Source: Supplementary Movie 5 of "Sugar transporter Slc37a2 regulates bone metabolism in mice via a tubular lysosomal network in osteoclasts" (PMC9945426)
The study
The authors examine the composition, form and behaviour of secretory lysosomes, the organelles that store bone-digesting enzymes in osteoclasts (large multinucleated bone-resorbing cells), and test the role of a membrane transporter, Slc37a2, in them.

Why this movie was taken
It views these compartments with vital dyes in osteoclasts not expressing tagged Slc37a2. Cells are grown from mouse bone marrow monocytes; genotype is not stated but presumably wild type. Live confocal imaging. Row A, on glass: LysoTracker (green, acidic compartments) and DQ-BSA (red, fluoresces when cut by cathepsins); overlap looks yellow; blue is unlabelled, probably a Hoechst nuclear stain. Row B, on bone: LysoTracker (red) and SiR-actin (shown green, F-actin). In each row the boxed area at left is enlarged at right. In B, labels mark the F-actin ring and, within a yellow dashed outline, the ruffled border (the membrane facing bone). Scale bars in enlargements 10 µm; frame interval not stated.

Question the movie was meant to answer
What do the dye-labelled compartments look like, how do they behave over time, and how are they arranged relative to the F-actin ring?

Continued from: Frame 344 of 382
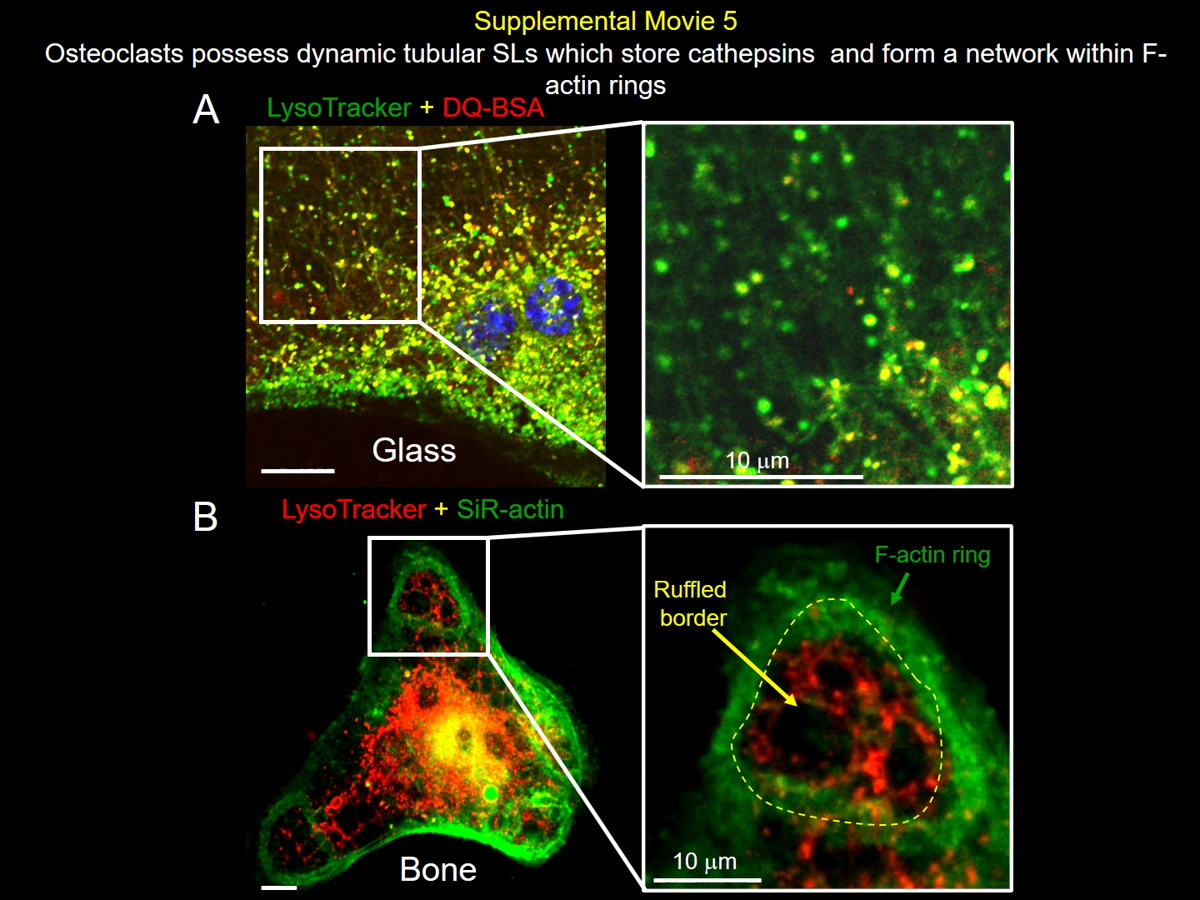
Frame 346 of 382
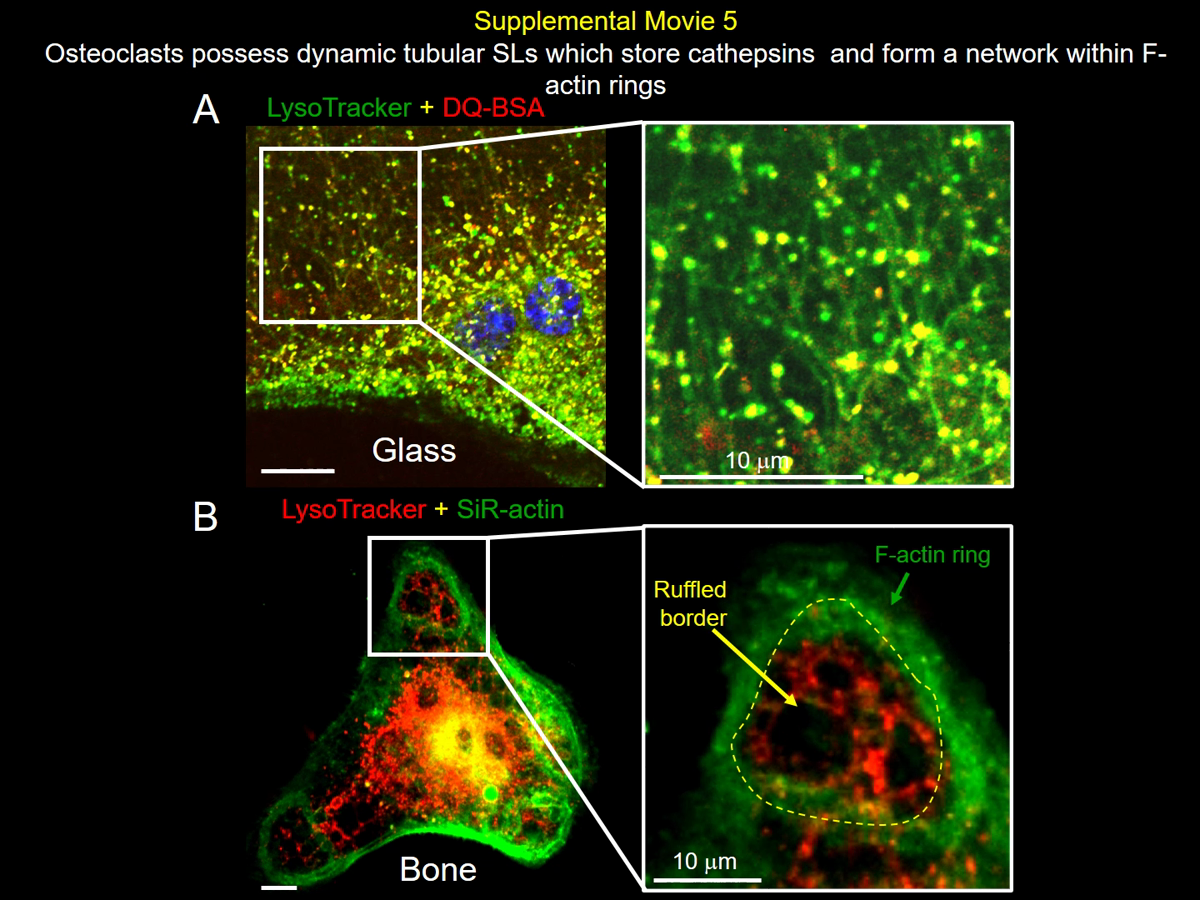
The osteoclast on glass has not regrown its acidic tubules or regained proteolysis. The long LysoTracker-positive tubules, the short rods and the strong DQ-BSA signal return together within two frames, in the known starting arrangement, so a sixth pass of the same recording begins and adds no independent evidence.

On bone, the osteoclast holds its looped network. The rounded upper loop, the wide far-side loop with its thick branch and the large LysoTracker-poor gap all persist inside an unchanged F-actin ring. Only the beading along the links differs slightly, so the loops are at least briefly stable, although two frames cannot test what guides the tubules. Acidic spots on the cell-body side look a little more distinct, without visible entry into the ring. The actin spot beyond the cell edge appears to shift about 1 µm back toward the cell, so its earlier outward movement was not a steady departure; a loose fragment jostling nearby still fits.

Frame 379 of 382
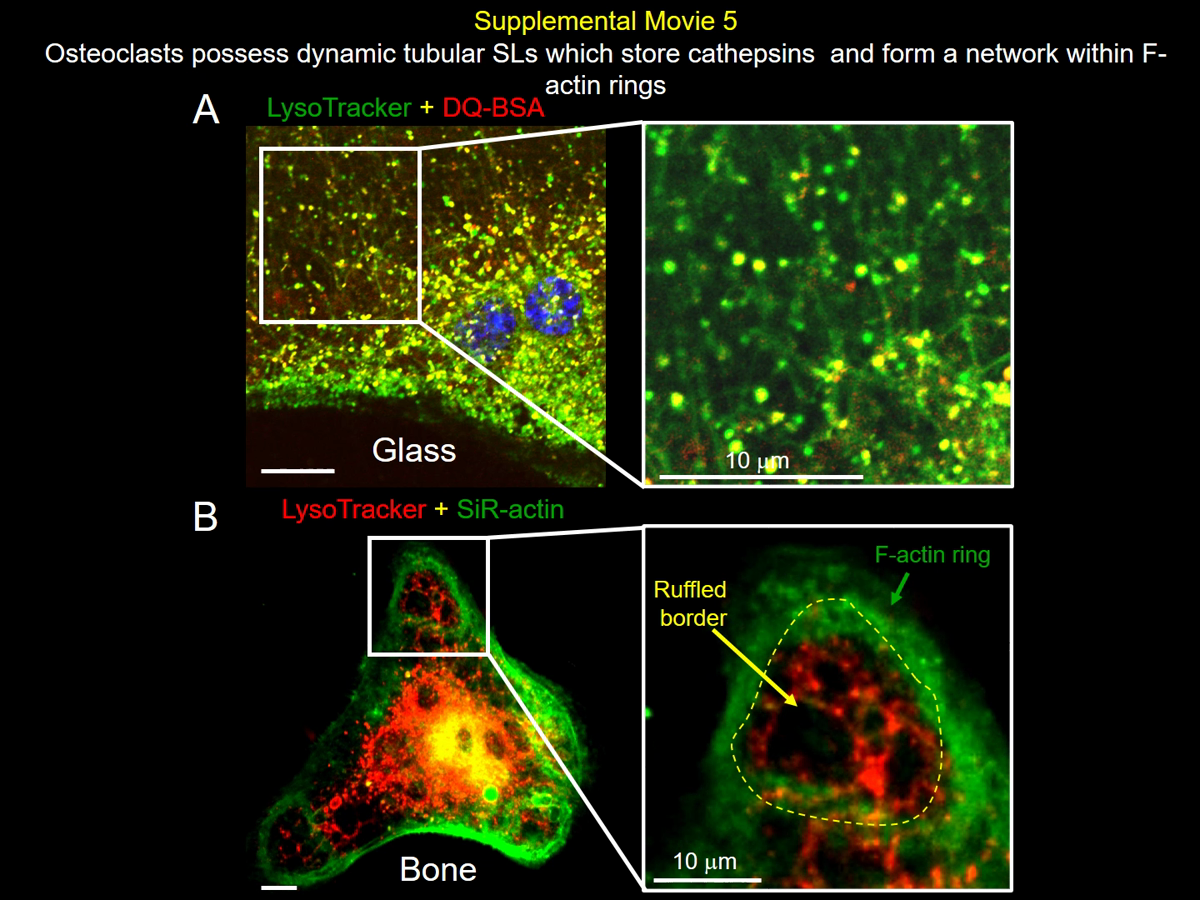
The osteoclast on bone keeps its acidic network bundled around open spaces while the F-actin ring stays fixed. From about midway, a small loop with a LysoTracker-poor centre becomes clear at the junction between the upper and far-side loops. By the end the upper loop looks more beaded and less closed, and the far-side loop is slightly narrower. The thick branch and the large gap persist, consistent with tubules breaking and reconnecting around a lasting layout, although slight refocusing could alter loop outlines.

On the cell-body side, scattered acidic spots line up into strands reaching the ring margin near the thick branch, and acidic material overlaps the F-actin band there at least as much as at any earlier point. The supply pool has re-formed against the sealing zone, but no entry is resolved. The actin spot brightens beyond the cell edge, vanishes, then faintly returns, again favouring a loose fragment.

In the glass replay, the vesicle pair again shifts about 1.5 µm while many neighbours shift less in broadly the same direction, so shared cytoplasmic or sample drift explains part of its movement.

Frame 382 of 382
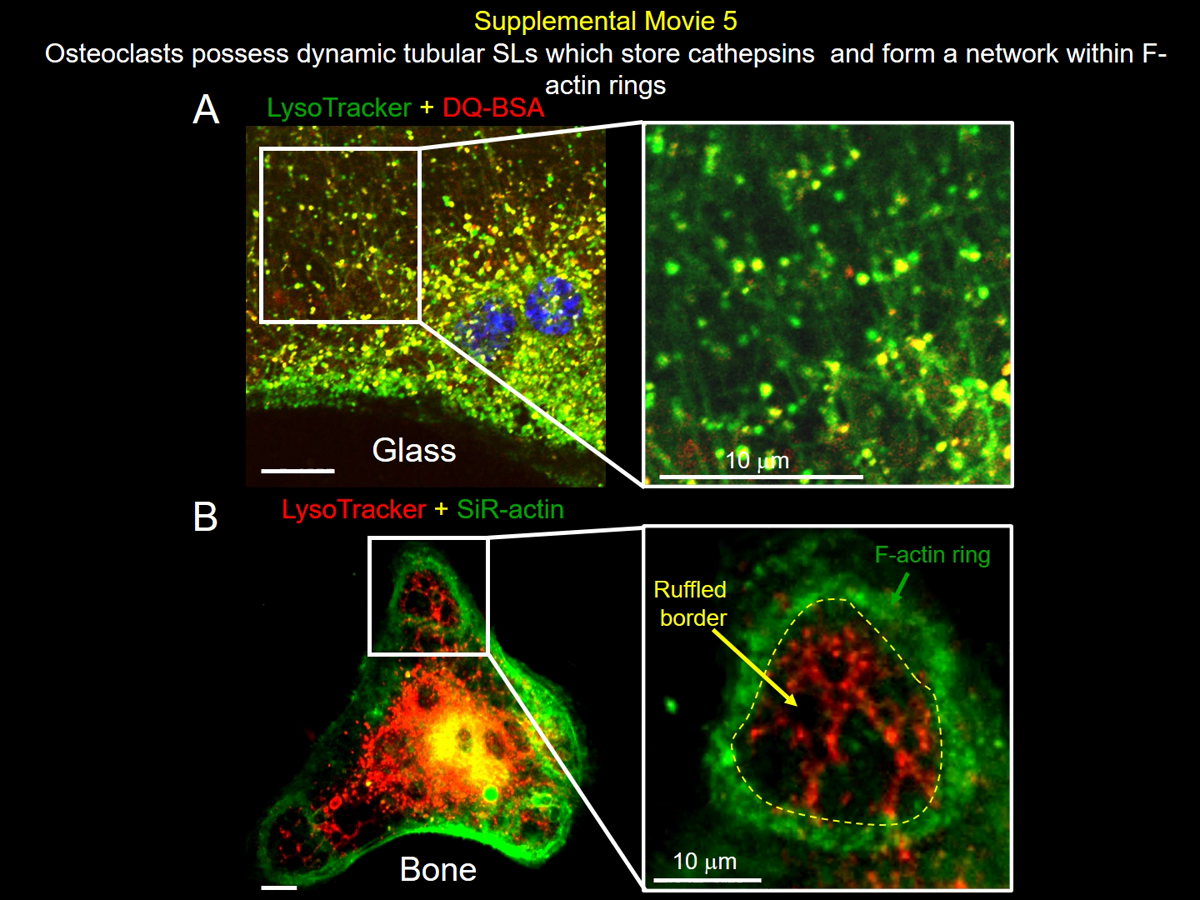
The osteoclast on bone did not remodel this resorption site in a moment. Between near-identical frames and the last one, the enlarged view returns to its opening image: the thick acidic branch and the wide far-side loop give way to a small upper loop above an open fork, and the F-actin ring regains its first outline. The view of the whole cell still shows the late layout, so only the enlargement has restarted. The glass cell simply takes the next ordinary step in its replay. Nothing here counts as fusion or secretion.

The jump sets the beginning beside the end. An acidic network persisted inside the ring throughout, but its open fork was filled in and then reorganised into a thick branch between two large acid-poor spaces. The site itself also narrowed: at the end the ring's inner edge lay about 2 µm farther in on the side away from the cell body and 2–3 µm farther in on the cell-body side, where acidic material had come to overlap the actin band. Focal drift could account for part of this, but the inward shift took place gradually and early.

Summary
The osteoclast keeps its acidic stores in two forms, round vesicles and thin tubules. On bone it gathers them inside F-actin rings, where fusion would deliver acid and cathepsins. Times are frame numbers, as the interval is unstated.

On glass, one 69-frame recording (about 25 distinct images) replays, restarting at 70, 139, 208, 277 and 346; its overview is a still. Long LysoTracker-positive tubules bend and fade, short rods give way to round compartments by about 29–32, and peripheral vesicles move 1–3 µm, partly through shared drift.

On bone, the boxed ring narrows: between about 30 and 137 its inner edge moves in by about 2 µm away from the cell body and 2–3 µm facing it, where one actin band fades and another forms; later it is mostly steady. Inside, an open fork (1) is filled with cross-links (101–167). From about 206 a thick branch gathers while a round acid-poor gap beside it grows from about 3.5 µm (150) to 5.5 µm (344), and acidic material increasingly overlaps the cell-body actin band. Acidic spots outside the ring gather and scatter repeatedly.

In frame 382 the enlarged bone view matches frame 1 while the overview keeps its late layout: the enlargement restarted.

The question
The movie answers partly. Form is clear: acidic vesicles, many with cleaved DQ-BSA, coexist with thin tubules (frame 1). On bone, acidic compartments form a branched, looped network largely enclosed by the F-actin ring (1, 101, 208, 310), least cleanly at the cell-body margin late on.

Behaviour is partly answered. Links are redrawn within the ring (1 to 379), and rods give way to vesicles on glass (1 to 29). Fission, rounding and focus changes cannot be separated, and the glass passes are one sample.

It does not show continuous membrane, fusion with the ruffled border or secretion. Cathepsin activity is supported in vesicles but weakly in tubules, where DQ-BSA is faint.

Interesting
1. One rounded gap in the acidic network widens steadily for more than half the movie, while a smaller loop of 2–3 µm above it hardly changes. The growing gap may be a vacuole carrying resorbed material, the deepening pit, or a tubule-free membrane domain. The growth is fairly certain, the cause is not. Round vacuoles lined by Slc37a2 appear in the paper's Movie 1, on glass. Test with membrane, nuclear and fluid-phase dyes and labelled bone collagen in z-stacks.

2. Rings of one cell differ in acidic content: a second ring holds only scattered spots, thinnest near 43, which roughly double in area between 101 and the end without forming a comparable network. The osteoclast might load its resorption sites at different times. Confidence is low to moderate, since focus may differ. Test with volumetric imaging of all rings, a pH-sensitive fusion reporter and later pit depth.

3. Tubules are acidic but show little cleaved DQ-BSA. They may be younger, exclude cargo or digest less; thin tubules may also fall below detection. In the paper's Movie 1 a cathepsin K probe is strongest in swellings and weaker in thin stretches, which fits small volume. I am moderately sure of the difference, unsure of its meaning. Test with an always-fluorescent cargo beside DQ-BSA, ratiometric pH, and an activity-based cathepsin probe.

